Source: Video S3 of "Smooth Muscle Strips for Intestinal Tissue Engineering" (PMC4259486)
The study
The authors take smooth muscle from the intestine of 3-5 day old Lewis rat pups and culture it either as small intact pieces (muscle strips) or as enzymatically dissociated, isolated smooth muscle cells (ISMC), and compare the two for cell markers, calcium activity and contraction.

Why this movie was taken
It is the calcium recording of the dissociated ISMC after 14 days on collagen-coated plastic. No drug addition is mentioned. Cells were loaded with Fluo-4 Direct, a dye that fluoresces more when intracellular calcium rises. What is shown is not raw fluorescence but a processed difference image: the initial image is subtracted from each frame and the change drawn in grayscale. According to the paper, black = increase in calcium signal, white = decrease, mid-gray = no change; movement of cells can also produce black or white. Single panel, 100x magnification; the bar at lower right is probably the 200 µm bar of the matching figure. Only every 4th recorded frame was kept; the frame interval is not stated and no clock is printed.

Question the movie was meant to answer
Does intracellular calcium change over time in these cells, and if so, where and with what time pattern?

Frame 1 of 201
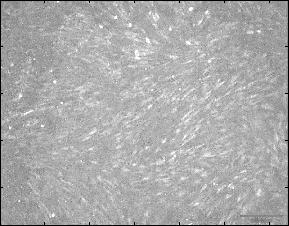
These are intestinal smooth muscle cells that were dissociated from rat pups and have been growing for 14 days as a sheet on collagen. Smooth muscle generally contracts when calcium enters through voltage-gated channels or leaves the sarcoplasmic reticulum; calcium-bound calmodulin then activates myosin light-chain kinase. In the intact gut, interstitial cells of Cajal pace this activity (PMC7806270), enteric neurons modulate it, and gap junctions help spread it (PMC11458798, embryonic gut). Dissociation breaks those contacts, so the recording asks whether these cells still produce calcium changes without an added drug, and whether neighbours act together or independently.

The cells are densely packed and locally aligned: narrow, spindle-like profiles run parallel through the centre, and their orientation shifts toward the edges. Many slender profiles and compact spots, probably thicker cell bodies or rounded cells, stand out from the rest. This first image looks like a map of how strongly each cell fluoresces rather than a change over time, because every cell stands out with the same sign and in full outline, including the flat sheet between the bodies. I would therefore read the prominent cells as those holding more dye or more resting calcium, and not as cells whose calcium is falling. One image cannot separate dye loading from resting calcium, and it says nothing yet about waves or rhythm.

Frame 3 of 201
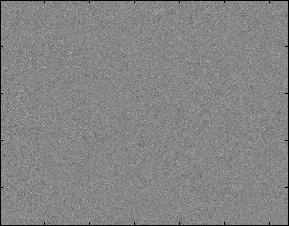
The smooth muscle cells now sit at their reference calcium level across the whole sheet. Fluo-4 shows only fine-grained noise, with no spindle-shaped cell, cluster or travelling front standing out, so no rise large enough to detect is under way. A difference image hides steady calcium, so this means unchanged since the reference, not necessarily low.

The cell outlines of frame 1 have vanished from all the cells at once. Frame 2 is perfectly uniform, as an image minus itself must be, so it is the reference, and frame 1 is most probably that starting fluorescence shown before subtraction. Its bright profiles mark dye-rich cells, and their disappearance is the start of the subtraction rather than calcium recovering. I would treat frames 2 to 3 as the baseline for judging later calcium changes.

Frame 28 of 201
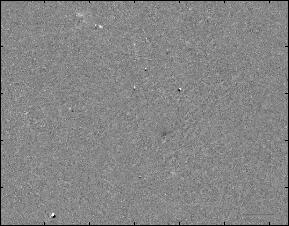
Two smooth muscle cells, well apart, each produce a brief calcium transient while their neighbours stay at baseline. The stronger one lies just below and right of centre: its Fluo-4 signal starts up near frame 16, peaks at 24 with the rise extending into tapered processes, and has lost about a third of its height by 28. A smaller cell toward the upper right rises from about frame 19 and also peaks near 24. Release from the sarcoplasmic reticulum or entry through membrane channels could cause such rises, with pumps then clearing the calcium; the movie cannot say which. The near-identical timing of two distant cells may be chance, and no front passes through the cells between them.

A diffuse patch near the upper edge drops below reference from about frame 20 and stays there, perhaps a cell whose calcium was higher at the start, although movement or focus could also lower it.

The sharp paired increases and decreases at scattered compact bodies grow gradually and persist, so they are displacements and not calcium. The bodies shift broadly the same way while the sheet shows no comparable shift, which suggests rounded cells or debris sliding over it, perhaps by fluid flow, rather than cells contracting.

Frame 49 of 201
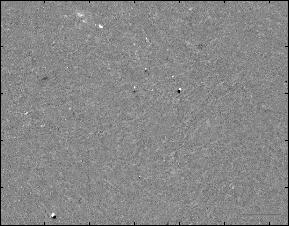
Two more smooth muscle cells raise their calcium, each at its own time and well away from the central one. The central cell decays slowly, with about a third of its rise left at frame 35, and reaches baseline near 42. Meanwhile a spindle-shaped cell in the left part of the sheet begins to rise near frame 29 and is still climbing to its maximum at 49, so it takes about 20 frames to do what the central cell did in about 8. A third cell, toward the upper right, rises from about frame 35, peaks near 45 and is just beginning to fall. Neither new signal has a matching decrease beside it, which favours calcium over displacement.

The third cell lies directly beside the small upper-right cell that pulsed near frame 24, yet it rises only as that neighbour returns to baseline. Close neighbours can therefore fire at separate times. Each cell is probably releasing or admitting calcium on its own, without a shared pacemaker, though single events establish no rhythm.

The upper patch stays below reference and sharpens into compact spots, while the paired signals at compact bodies slowly strengthen, supporting gradual movement rather than calcium cycling there.

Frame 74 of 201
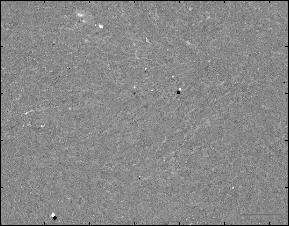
The smooth muscle cells that had raised their calcium recover on separate schedules, and one of the earlier cells fires again. The small upper-right cell that pulsed near frame 24 rises a second time from about frame 50, peaks near 58 and fades after 70, so at least one cell repeats in place. Its direct neighbour, which peaked near 45, is falling over the same frames and is back near baseline by about 60. The left cell peaks near frame 50, has lost half its rise by about 65 and is still slightly raised at 74. These gradual, reversible falls support calcium transients over lasting displacement, probably ended by pumping into the sarcoplasmic reticulum and out of the cell. A weak spot in the lower left-centre is just reaching its peak near 73.

A cell right of centre does the opposite: its signal has sunk slowly since about frame 20 and is lowest near 62, which could be calcium falling below its starting level or a focus change.

The compact spot below and to the right of the left cell is not a transient, because it travels steadily away from the place it left. The slender profile below the left cell keeps losing signal along its length; it was bright at the start, so bleaching or dye loss is as likely as falling calcium or slow retraction.

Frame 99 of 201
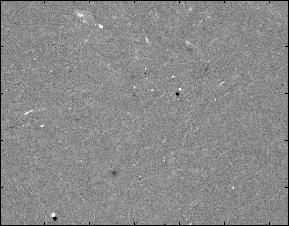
Three smooth muscle cells, well apart in the sheet, raise their calcium late in this interval, though not from one shared start. The cell near the middle begins first, rising weakly from about frame 86 to a peak near 95. The cell below centre starts near 91 and is strongest, reaching its peak at 99. The small upper-right cell starts near 93, its third pulse in the same place, about 40 frames after the second. None has a matching decrease that grows with it, favouring calcium. No front joins them, and each rise takes several frames, so a slow wave would have been seen; a fast shared trigger is not excluded.

Before this, a small cell near the left edge gives a short pulse between about frames 76 and 86 and recovers fully. Another upper-right cell is also raised by 99, but it has crept up since about frame 70 rather than firing, so calcium, shape or focus could be changing.

The slender profile at the left keeps losing signal, and cells that were bright at the start dim slowly across the sheet, which fits bleaching or dye loss better than a shared calcium fall. One central compact body's paired signals move farther apart, supporting continued displacement there. The fine lines fluctuate together with a trace of the scale bar, so I read them as an image-wide effect.

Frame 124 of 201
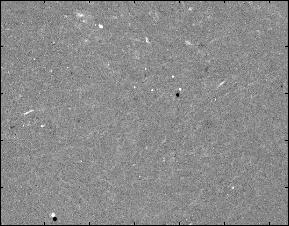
The smooth muscle cell below centre completes a brief calcium transient: its Fluo-4 signal is still up at frame 103, fading at 107 and lost in the noise by 111. It declines in place without leaving a trail, so calcium clearance is more likely than a body drifting over the cells. The cell near the middle loses part of its faint rise, and the small upper-right cell ends its third pulse by about 113. The other upper-right cell stays weakly raised throughout. Their different durations argue against a shared, synchronized beat.

Two further cells are now rising. The upper-right cell that pulsed near frame 45 climbs again from about 107, so it too repeats. The cell right of centre, which had been below its reference level since about frame 20, passes back through reference near 108 and is clearly above it by 124. Its slow fall and rise looks like a drawn-out calcium swing, though focus could contribute. No front joins these cells.

The slender profile at the left still sits below reference, and another right of centre grows longer and clearer over many frames. Such slow, lasting loss in profiles that started bright probably reflects dye loss, slight retraction or a focus change, although falling calcium remains possible. The central compact body moves on slightly and then stops near frame 115.

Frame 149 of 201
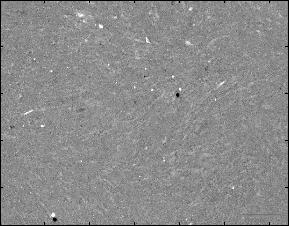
The two rises under way at frame 124 prove to be slow, reversible calcium transients in separate smooth muscle cells. The upper-right one peaks near frame 128, has lost half its height by about 141 and is near baseline by 150. The one right of centre peaks near 131 and falls to about half by 144, with a remnant still there at 149. The small cell beside the upper-right one gives its fourth pulse over the same frames, starting near 126 and peaking near 133. These neighbours overlap this time, whereas near frames 24 to 60 they alternated, so each probably clears and refills its own calcium at its own pace.

A cell left of centre starts a new rise near frame 125 and climbs steadily, so that by 149 an elongated Fluo-4 increase is plain, with no decrease beside it that grows in step. The longer-lasting upper-right rise stays level; a small spot of lost signal now lies next to it, so a shape or position change could explain part of it. A fainter patch near the upper-left corner changes too slowly to call a transient. No front links these cells.

Slender profiles near the top centre and at the left stay below reference, probably through slow dye loss, shape or focus change. The aligned lines return from 137 together with the scale-bar trace, so I do not read them as sheet-wide calcium activity.

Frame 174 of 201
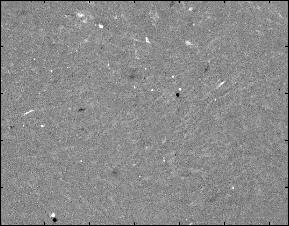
The smooth muscle cells below centre and just above centre each fire for the second time, again nearly together. They occupy the same two places that rose between frames 86 and 99. This time both start near 162 to 163; the lower cell peaks at about 167 and is half recovered by 176, while the upper one peaks near 169 and stays raised but diffuse. A rise of about 5 frames with slower decay fits a burst of calcium release or entry followed by pumping.

The small upper-right cell pulses a fifth time, peaking near 168. Its peaks at about 24, 58, 100, 133 and 168 lie 33 to 42 frames apart, so this one cell looks close to rhythmic, while its neighbours do not share its period. A weak rise in the lower left also peaks near 166. So several distant cells peak within a few frames of each other; a shared input is possible, but no front runs between them and so few events could coincide by chance.

The elongated cell left of centre is in a slow, sustained calcium rise that levels off by about 170. Its signal becomes darker and more compact, so slight shortening or movement could add to it, but contraction is not shown. The longer-lasting upper-right rise also remains.

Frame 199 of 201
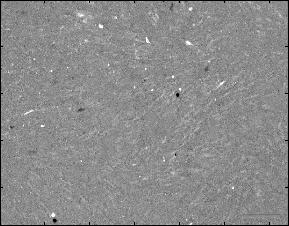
The smooth muscle cell just below and right of centre fires again, about 160 frames after its first pulse. The Fluo-4 rise has the same position and the same tapered outline as at frame 24, starts near 178, peaks near 184 and is nearly gone by 195. It is therefore one cell repeating with a long quiet gap rather than a new responder. The small spot of signal loss beside it was there before and remains afterward, so displacement is a poor explanation. The small cell near the left edge that pulsed near frame 80 also repeats, between about 178 and 188.

A spindle-shaped cell in the lower left rises quickly from about frame 185, peaks near 190 and is still up at 199, clearly above noise and stronger than its weak rise near 166. The two cells that rose together near 163 recover separately: the lower one is almost lost by 178, while the one above centre fades over many more frames.

The left-of-centre cell holds a plateau and the longer-lasting upper-right cell remains raised at 199. Prolonged calcium elevation is possible, but without recovery a slow shape or focus change cannot be excluded. A dark profile at the top edge creeps inward in the direction the compact bodies move, so I read it as displacement.

The cells show local calcium changes at several repeating sites, with no visible wave or common rhythm.

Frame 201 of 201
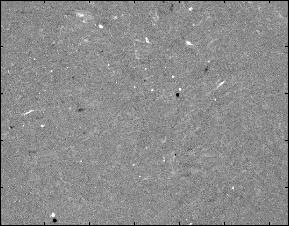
The smooth muscle cells start no clear new calcium transient in these last frames. The left-of-centre and upper-right cells still hold raised Fluo-4 signal, so the recording ends before either recovers; slow calcium clearance or continued entry could sustain them, but a shape or focus change remains possible. The lower-left cell that fired near frame 185 is still raised at 201 but has passed its peak, as expected of a transient being cleared slowly.

The cells' aligned outlines fade together with the scale-bar trace between 199 and 201, which further supports an image-wide effect over a sheet-wide fall in calcium. The slender profiles and paired compact bodies stay as they were, consistent with lasting displacement, dye loss or shape change.

For the original question, intracellular calcium does appear to change over time in these cells, in brief or prolonged episodes confined to scattered individuals. Several of those cells fired twice in the same place, and one small upper-right cell pulsed five times at fairly even spacing. No wave or rhythm common to the sheet is visible, perhaps because dissociation removed pacing or coupling, though this movie cannot test that.

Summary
Smooth muscle cells raise calcium by release from internal stores or entry through channels, then pump it away; in muscle generally, that calcium can trigger contraction. Frame 2 is the reference; frame 1 is most probably the starting fluorescence before subtraction, so it shows dye-rich cells and no change.

Only about ten cells or sites in the sheet gave clear rises, and most of the brief ones repeated in place. The cell below and right of centre pulsed at frames 16–42 and 178–201, the cell below centre at 91–111 and 163–180, the cell near or just above centre weakly from 86 and strongly from 162, a left-edge cell near 80 and 183, and an upper-right cell near 45 and 128. A small cell beside that one pulsed five times, near 24, 58, 100, 133 and 168. A left cell rose once (29 to about 90), a lower-left cell rose from 185, and a cell right of centre dipped until 62 and then rose to a peak at 131. A left-of-centre cell (from 125) and another upper-right cell (from about 70) never recovered. Cells bright at the start dimmed slowly, probably by bleaching or dye loss, and compact bodies slid over the sheet.

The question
Mostly answered. Calcium does appear to change over time, in scattered single cells rather than across the sheet. The best evidence is signals that rise over several frames, decay more slowly and return in the same place and outline, such as the cell pulsing at 24 and 184. One cell looks close to rhythmic, with peaks 33 to 42 frames apart; the others fired too few times to show a period. No travelling wave or sheet-wide rhythm is visible. In the same paper's muscle-strip recording (S2 Video), by contrast, a ring-shaped cluster beside the strip brightens as a group about every 19 frames. Without a frame interval, real rates are unknown and the two movies cannot be compared in seconds. Signals that never recover could reflect movement or focus.

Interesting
One small upper-right cell pulsed five times at fairly even spacing, while its direct neighbour fired only twice at other times. It could be a smooth muscle cell with its own store-based oscillator or a surviving interstitial cell. Confidence is high for the repeats, moderate for rhythm, low for identity. Test with longer recording, store or channel blockers, and KIT and contractile-marker staining of the same cell.

Distant cells sometimes peaked together, around 94–100 and again around 164–169, in the second case within about five frames. A shared input or unseen connecting cells could link them, but shuffling the event times gives similar coincidence in a few percent of trials, so chance remains possible. Confidence is low for coupling. Test with faster recording, trace correlation, a gap-junction blocker and tetrodotoxin.

The compact bodies all moved broadly the same way over a sheet that stayed put; the central one stopped near frame 115 while the lower-left one kept going. Fluid flow or settling acting on loosely attached rounded cells or debris explains this better than pulling by local cells. Confidence is high for displacement, moderate for passive sliding. Test with raw images, a viability dye and a change of flow or tilt.

